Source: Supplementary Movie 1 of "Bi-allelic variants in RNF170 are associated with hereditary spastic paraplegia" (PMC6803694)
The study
The authors sequence families with hereditary spastic paraplegia, a disorder of the long motor axons, and examine RNF170, a ubiquitin E3 ligase that targets IP3 receptors (calcium release channels of the endoplasmic reticulum) for degradation. They use patient fibroblasts, edited SH-SY5Y cells, and zebrafish embryos in which rnf170 is knocked down with antisense morpholinos injected at the 1-2 cell stage.

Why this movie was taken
It is the control of a touch-evoked motility assay at 48 hours post fertilisation, for comparison with rnf170 knockdown embryos in other movies. The embryos (wild-type AB × Tup LF) received a control morpholino against an intronic sequence of the human beta-globin gene. They are prodded gently with a blunt implement, the dark rod in the field. Single panel, transmitted light, no fluorescent marker; dark areas are natural pigment or debris. Several embryos are in view at the start. No clock or scale bar is visible in the frames supplied; frame interval and scale are not stated. The file has 647 frames.

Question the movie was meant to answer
How do control embryos behave when touched, and does each one respond?

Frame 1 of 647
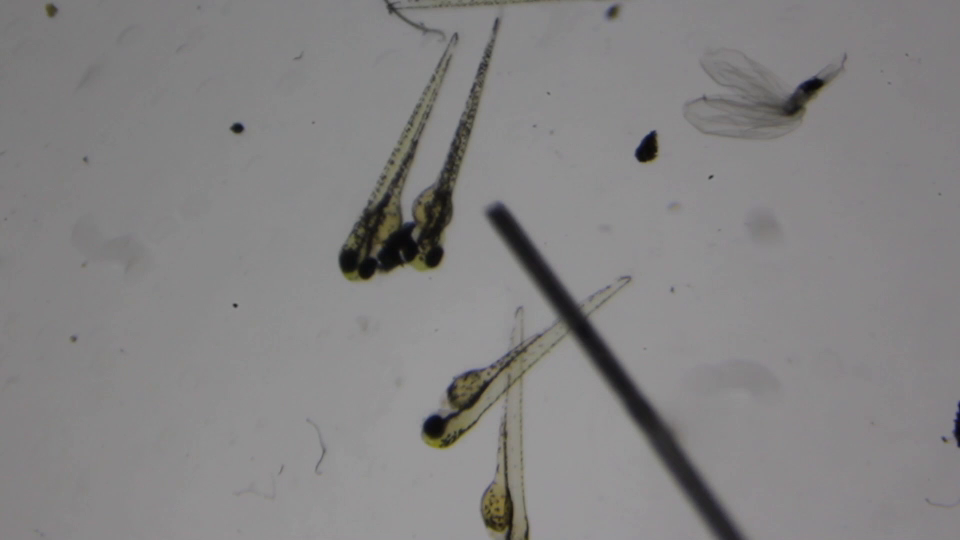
These are hatched two-day zebrafish embryos, and the assay tests a whole reflex arc from skin to muscle. From other work, touch on the trunk or tail is sensed by Rohon-Beard neurons and touch on the head by trigeminal neurons. Their signals reach spinal interneurons and hindbrain reticulospinal cells, including the Mauthner pair. Motor axons then drive the myotomes on one side into a fast bend away from the stimulus, followed by alternating contractions that swim the fish off. Failure at any step could weaken the response, so the test reports on the circuit and muscle together, not on motor axons alone. The control morpholino should leave this arc intact and set the baseline for rnf170 knockdown.

At least five embryos are wholly or partly in view, with straight trunks and tails, pigmented eyes, melanophores along the body and yolk still feeding them, so gross development looks normal. None is bent, which fits rest between touches, though one frame cannot prove stillness. Some lie on their sides, as expected before the swim bladder inflates. The probe's shaft crosses one embryo's tail in projection, but its tip lies in open water, so contact is not established and no response can yet be scored.

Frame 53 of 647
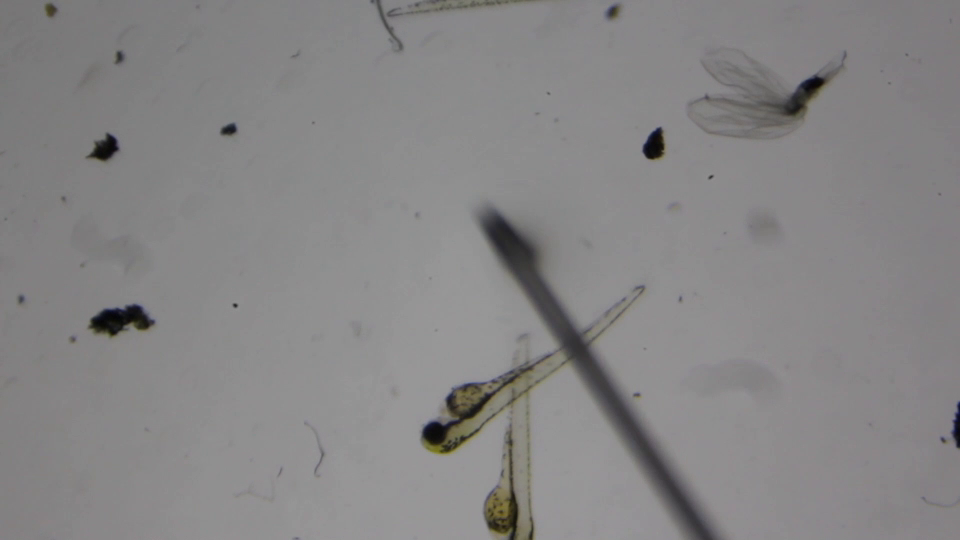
The touch reflex fires here, and two control embryos escape. The probe tip reaches the trunk-tail region of the nearer embryo at about frame 37, with both animals still straight. By frame 39 both have left their resting place as curved blurs, and by frame 41 they are out of view. One faint trace is a long S running off past the heads of the lower embryos. The other probably leaves on the side where the tails had pointed, which would need a turn of more than a right angle first. Opposite curves along one body are what left and right myotomes make when they contract in turn, so spinal rhythm, motor axons and muscle were all working. Whether Mauthner cells drove the turn cannot be read here. The dark clump between their heads was debris, now scattered, probably by their wake.

Only one embryo was evidently touched. Its neighbour probably responded to being knocked or to the sudden water movement, so its escape is not an independent test of the probe.

The two embryos below appear to bow at frame 51 as the rod lifts away, but their heads and yolks stay almost in place and the bow is nearly gone by frame 53. Water drawn up by the rod probably refracted their image, so this is not muscle contraction, and neither counts as a failed response.

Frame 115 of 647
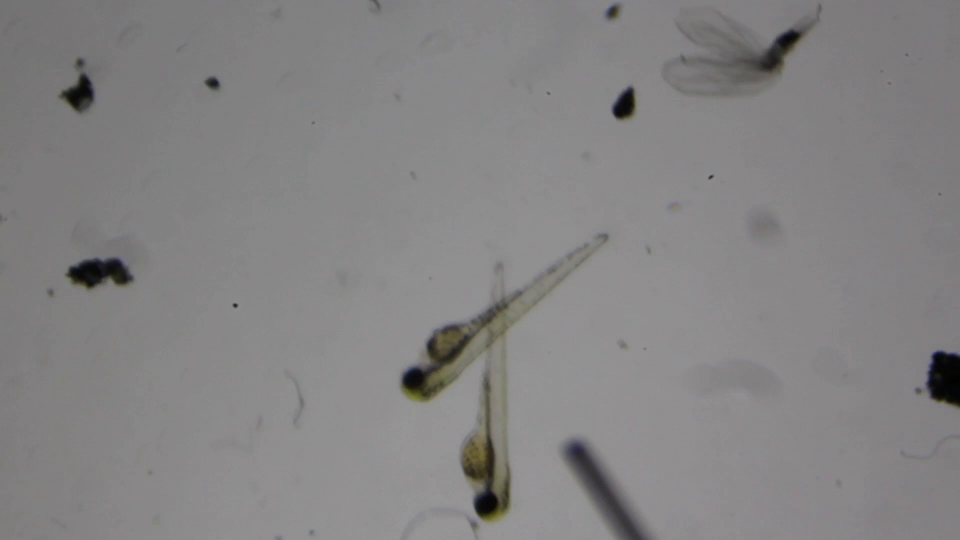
The two remaining control embryos are at rest, with no sign that their swimming circuit is active. Both trunks stay straight as the probe withdraws and then hovers nearby. The lower embryo's tail regains its full length between frames 53 and 55 while its yolk hardly moves, so the water surface disturbed by the rod probably distorted its image and the tail did not slide or bend. The later larger displacement is the field being moved: embryos and debris shift together, bringing the lower embryo's head into view and taking the embryo at the upper edge out of it.

This quiet fits the age. In other work, spontaneous coiling has largely faded by two days, and swimming comes in occasional bouts or is triggered by touch. The spinal network is probably below threshold, awaiting sensory or hindbrain drive. Low background movement makes a response easier to link to touch.

The shaft's withdrawal without a lasting bend supports its having passed above the upper embryo. The tip now lies beside the lower embryo without evident contact, so neither can yet be scored.

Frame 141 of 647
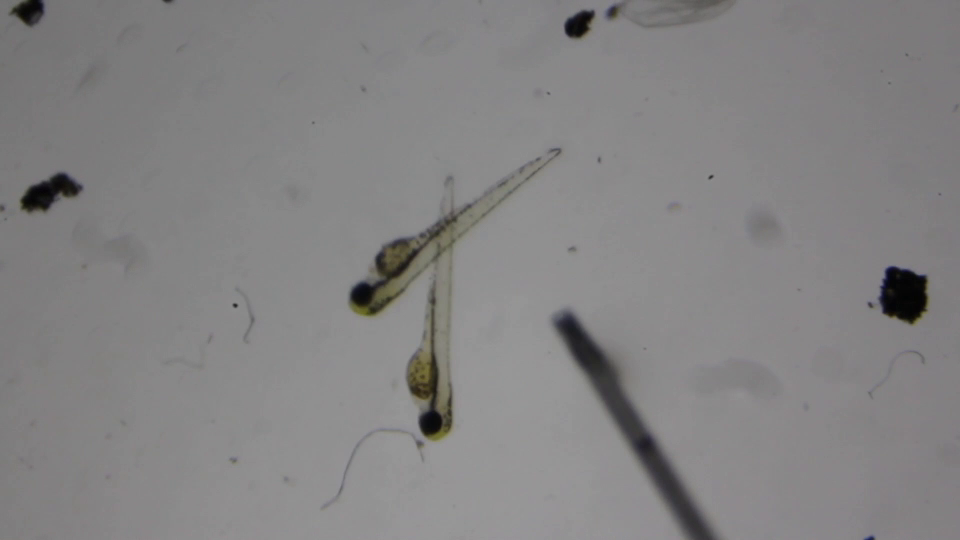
The two remaining control embryos keep their swimming circuits quiet even though the dish is being moved under them. Both are carried along with the debris while specks fixed in the optics stay put, and neither trunk forms a bend. The upper embryo's tail swings slightly and partly returns at around frames 132 to 141, but its body stays straight, so sloshing water probably moved it rather than myotome contraction.

Gentle bulk motion therefore seems too weak a stimulus here. That fits other work in which touch escape works by two days, while acoustic startle and lateral-line responses mature later. It does not settle whether the earlier neighbour was knocked or moved by water, because that disturbance was much sharper, and brief puffs of fluid near the head are used to evoke escapes at two days (PMC7168183).

The probe tip comes into sharper focus as it is lowered into the water, but it still lies clear of both bodies. Neither embryo has been tested, so their stillness is the pre-stimulus baseline, not a failed response.

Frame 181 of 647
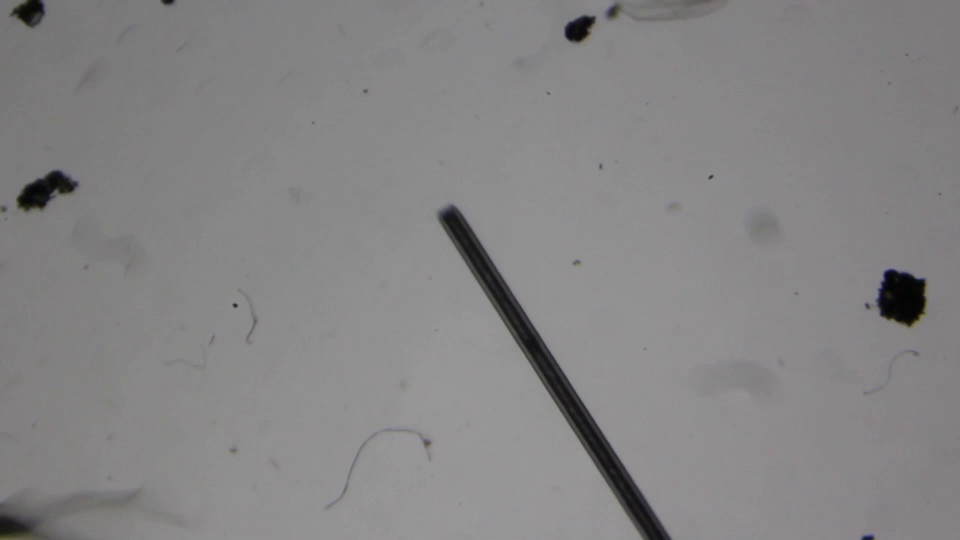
Touch now drives the last two control embryos into escape swimming. Both trunks stay straight through frame 177, when the tip reaches the dorsal side of the upper embryo's trunk near where the two bodies cross. By frame 179 both are moving, and by frame 181 both have left their resting place. Their quiet during the approach suggests that skin contact, not sight of the rod or slow water flow, set off the reflex.

The upper embryo drives forward at frame 179 as overlapping S-shaped blurs, with bends of opposite sign along its body. That is the pattern left and right myotomes make when they contract in alternation, so rhythmic swimming is already under way. The lower embryo moves headfirst along its own axis. At frame 181 one embryo is still leaving at the field edge, its tail smeared into a fan. Debris nearby barely moves, so the embryos propelled themselves.

The very first bend falls between the frames, and the tip could have touched either embryo or both. The overlapping partner may have been jostled, so both escaped, but this is not clearly two independent touch tests.

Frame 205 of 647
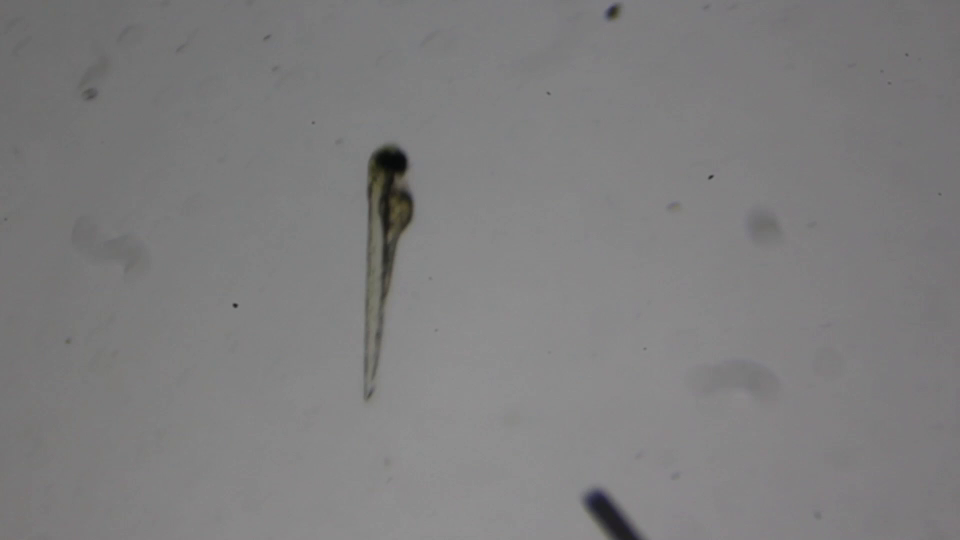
The touched pair's escape carries both control embryos right out of view: the last fan of beating tail is gone by frame 185, and neither returns before frame 201. The reflex therefore gave sustained propulsion rather than a single twitch, so the spinal rhythm generator, motor axons and muscle kept working after the first contraction. The probe meanwhile lifts out of focus and withdraws.

Between frames 201 and 205 the scene changes abruptly: the debris around the embryos vanishes while the smudges in the optics stay put. This is probably a cut or a move to a new field, so the embryo now in view did not swim in during a response. It could be a new animal or an earlier escaper, which matters when counting responders.

This embryo lies on its side with a pigmented eye, a yolk with its tapering extension, and a straight trunk. Its swimming circuit appears to be at rest, and the probe tip is well clear of its tail, so this is the baseline for another test.

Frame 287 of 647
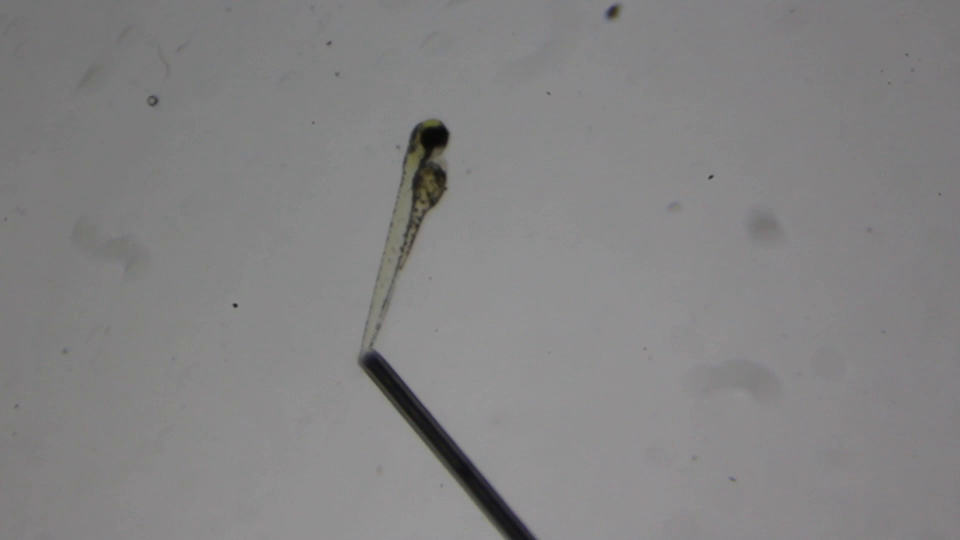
The embryo's escape circuit has not visibly fired, even though the probe appears to reach its skin. At first its tail swings slightly toward the advancing rod while the trunk stays straight, probably carried by moving water. By frame 246 the tip is beside the end of the yolk extension, and by frame 273 it overlaps the ventral edge there as the whole body pivots, tail away from the rod. A reflex would begin with one-sided myotome contraction and a curved trunk, so this rigid turn looks like pushing rather than an escape.

By frame 287 the tip overlaps the tail end and the embryo is still straight. A slow, soft push may leave Rohon-Beard neurons below the threshold needed to recruit the motor circuit, or the overlap may not be firm contact. A brief twitch between the frames seen could be missed, but no sustained swim occurred. This control has therefore not yet responded; a sharper tail prod would be a clearer test.

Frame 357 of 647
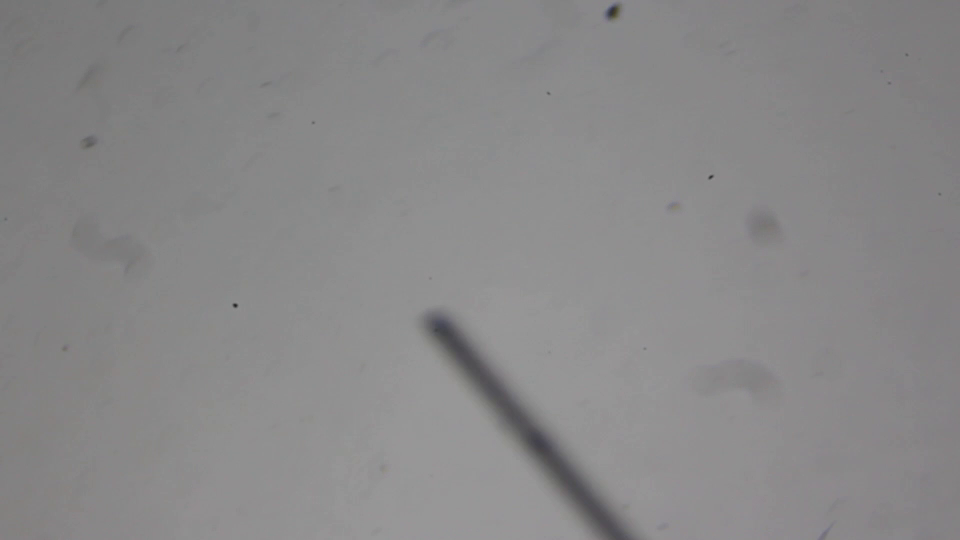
The third test ends in an escape, so this control embryo's touch circuit works after all. The embryo stays straight while the rod crosses its trunk from about frame 299 to 322, then the tip draws back to the ventral side near the end of the yolk extension. It is still in place at frame 335. By frame 337 its resting place is empty and its body is a streak leaving at the field edge ahead of where its head lay, although the tip has hardly moved in between.

The trunk did not shift while the rod overlapped it, so the rod was probably above the skin. The firm contact that activated Rohon-Beard neurons probably came only at frames 335 to 337, perhaps as a small downward press. This weakens my earlier suggestion of a subthreshold push at the tail; that overlap may not have been contact either.

Crossing that distance between two successive pictures requires active swimming, with motor axons driving repeated myotome contraction. The embryo leaves roughly forward, turned toward its ventral side. The first bend itself is not resolved, so latency cannot be scored. As the only embryo in view, it gives a cleaner response than the earlier pairs.

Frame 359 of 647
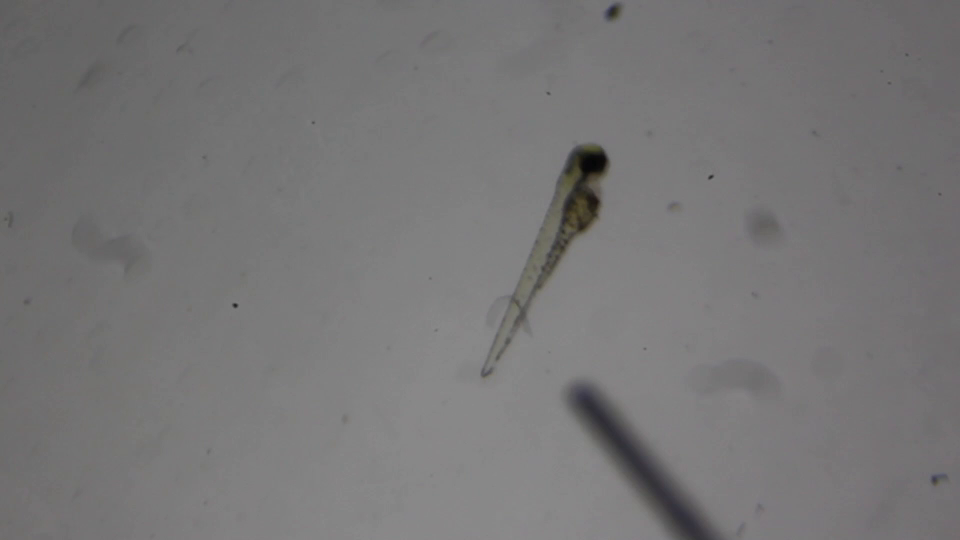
This control embryo appears to be at rest before a fourth touch test, with no sign that its swimming circuit is active. It did not visibly swim in. Over two frames the embryo appears whole while the rod jumps, the lighting dims and some of the loose debris changes, yet the smudges in the optics stay put, so this is almost certainly another cut. It could be a new sibling or the embryo that has just escaped, so the number of responses need not equal the number of animals tested.

The embryo lies on its side, with a pigmented eye, yolk and yolk extension, and melanophores along a straight trunk and tail. An active swim would normally bend the trunk through one-sided myotome contraction, although a single frame cannot exclude movement. The blurred rod tip, probably above the embryo's plane, lies clear of the tail on the ventral side. Rohon-Beard endings there have probably not yet been stimulated, so no response can be scored.

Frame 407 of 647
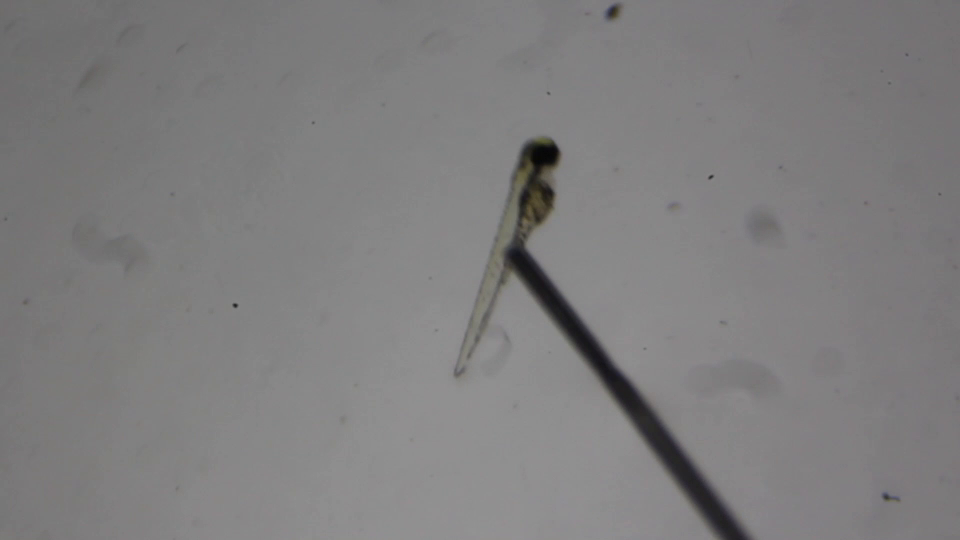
The embryo's escape circuit is still silent as the rod closes in. The embryo shifts back and forth by a fraction of its length, yet its trunk stays straight in every frame seen, so stirred water probably moves it rather than one-sided myotome contraction. By frame 407 the rod tip, now much sharper, overlaps the ventral trunk at the yolk extension. Contact is possible, but neither dent nor bend confirms it, and the Rohon-Beard neurons may only now be receiving their stimulus. This is not yet a failed response.

A thin thread beside the tail turns over repeatedly, appearing as a hook, an arc or a bracket while it stays close to the rocking tail. It is probably a fibre lying on or near the tail and tumbled by the current. It crosses the tail in projection without triggering an escape, so either it lies at another depth or its touch is too light to recruit the motor circuit.

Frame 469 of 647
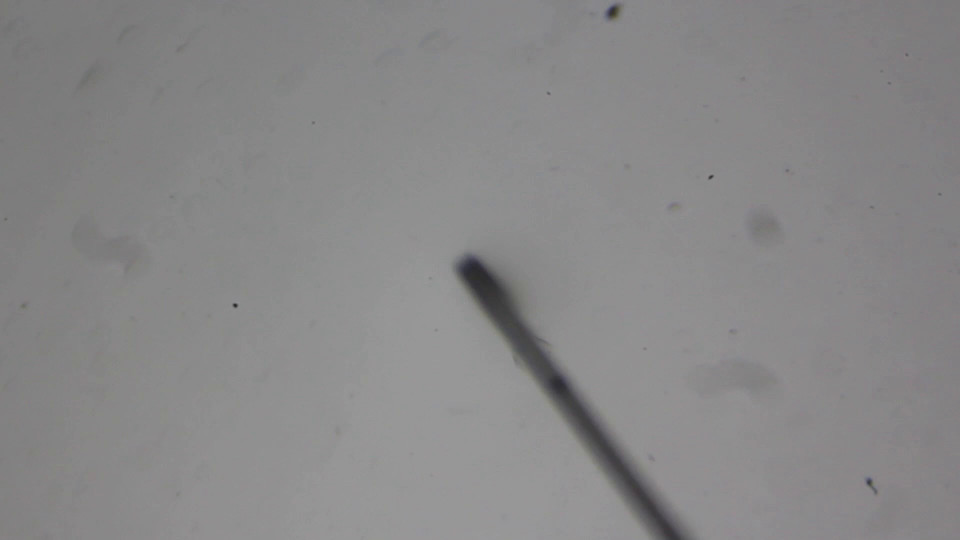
The fourth touch test ends in an escape, so this control embryo's arc from skin to muscle also works. Its trunk stays straight through frame 453 while the rod tip overlaps it near the yolk extension, with only small shifts back and forth. By frame 455 the tip has pushed forward by about a trunk's width, and the embryo has already gone about a body length from its resting place. At frame 457 it is leaving the field with a wavy, smeared tail, and by frame 459 only a trace remains at the edge.

The rod was probably lowered or pushed onto the embryo at that moment. Firm contact then likely fired Rohon-Beard endings. The wavy tail fits left and right myotomes contracting in alternation, and debris nearby barely moves, so the animal propelled itself. It leaves on a heading turned well over 40 degrees toward its ventral side, so a strong turn came first, but the bend that made it falls between the frames. The long overlap before it is not a slow reflex, because contact was never confirmed.

The thread comes off the tail as the embryo departs and is left behind.

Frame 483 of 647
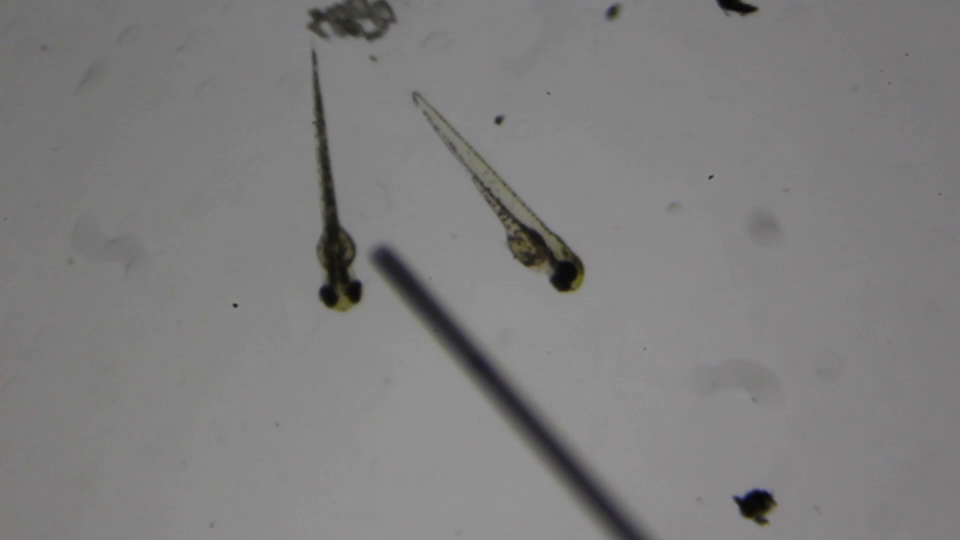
The escaped control embryo stays away as the rod lifts out of focus and withdraws, so its swim again outlasted a single twitch. The fibre left behind drifts free near the rod and shows a stiff, right-angled bracket shape by frame 477, with no movement of its own.

Two embryos then appear whole between frames 481 and 483, with new debris but the same fixed optical smudges, so this is another cut and a fifth test. They could be siblings or earlier escapers. Both trunks are straight, consistent with silent swimming circuits, though one frame cannot show rest. One embryo shows both eyes either side of its head, and the other lies mostly on its side. The blurred tip is close to the first embryo's head and yolk without evident contact. A touch there could recruit trigeminal or Rohon-Beard neurons, depending on where it lands. The gap between the animals may let their responses be scored separately.

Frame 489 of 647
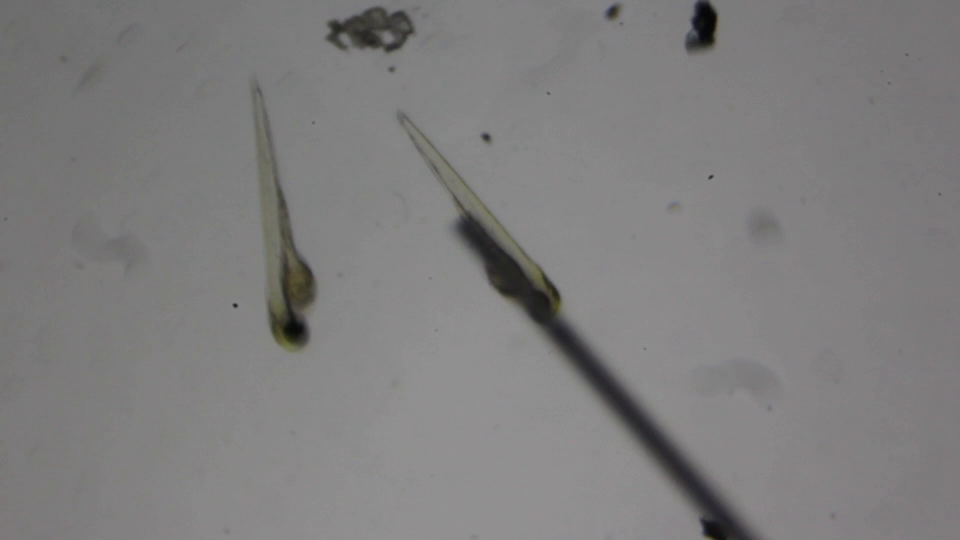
Neither embryo has launched an escape, although the first is rolling over. It goes from back-up, with both eyes showing, to lying on its side by frame 487, and it slides away from the rod without forming a trunk bend. This is probably a passive topple: an upright embryo without an inflated swim bladder is unstable, and in other work balance control matures after two days. Nearby debris and the second embryo also shift in the same general direction, so moving water or the dish probably helped. Its larger displacement could include a push from the rod or a weak twitch too brief to catch, so this is not a touch response.

The rod moves abruptly onto the second embryo between frames 487 and 488, covering its head, yolk and anterior trunk. That embryo stays straight through frame 489. The rod is still blurred, probably above the skin, so trigeminal and Rohon-Beard endings may not yet have been pressed. This control cannot be scored yet.

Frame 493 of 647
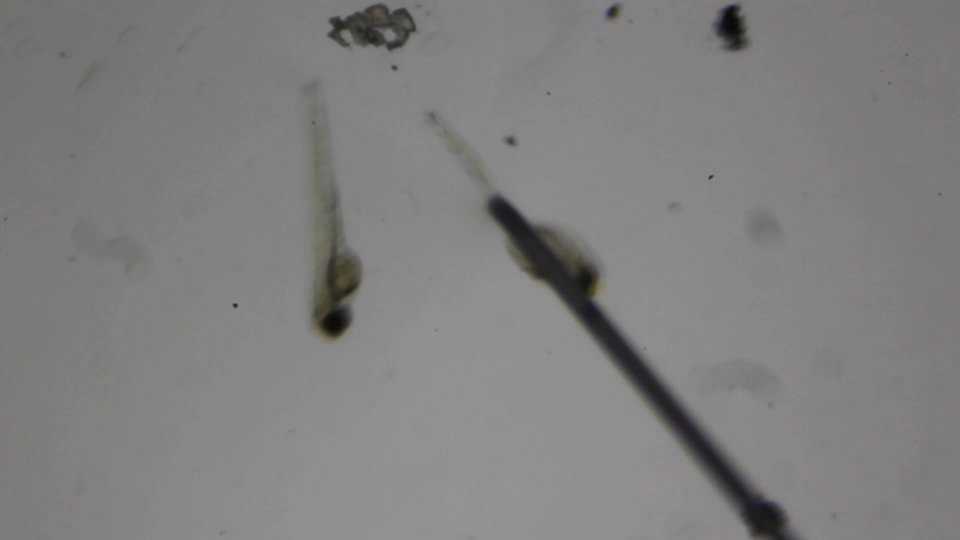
The second embryo has not visibly responded as the rod comes down over its yolk and anterior trunk. The yolk seems to bulge out on the ventral side at frame 491, and blurred, layered contours of the trunk and head appear on the dorsal side at frame 493. These distortions hug the rod as it sharpens, so they are more likely refraction by water gathering around it than a trunk contraction or a squeezed yolk. The tail end shifts by about as much as a loose particle beside it, so a current or dish movement probably carries it rather than myotomes. Trigeminal or Rohon-Beard endings may now be pressed, but there is no sign that the motor circuit has fired, and this control cannot be scored yet.

The first embryo slides sideways faster, its trunk smeared but straight. Loose debris moves the same way while other specks stay put, so a current stirred by the rod probably carries it. This supports passive drift over an early swim, although it travels farther than the debris.

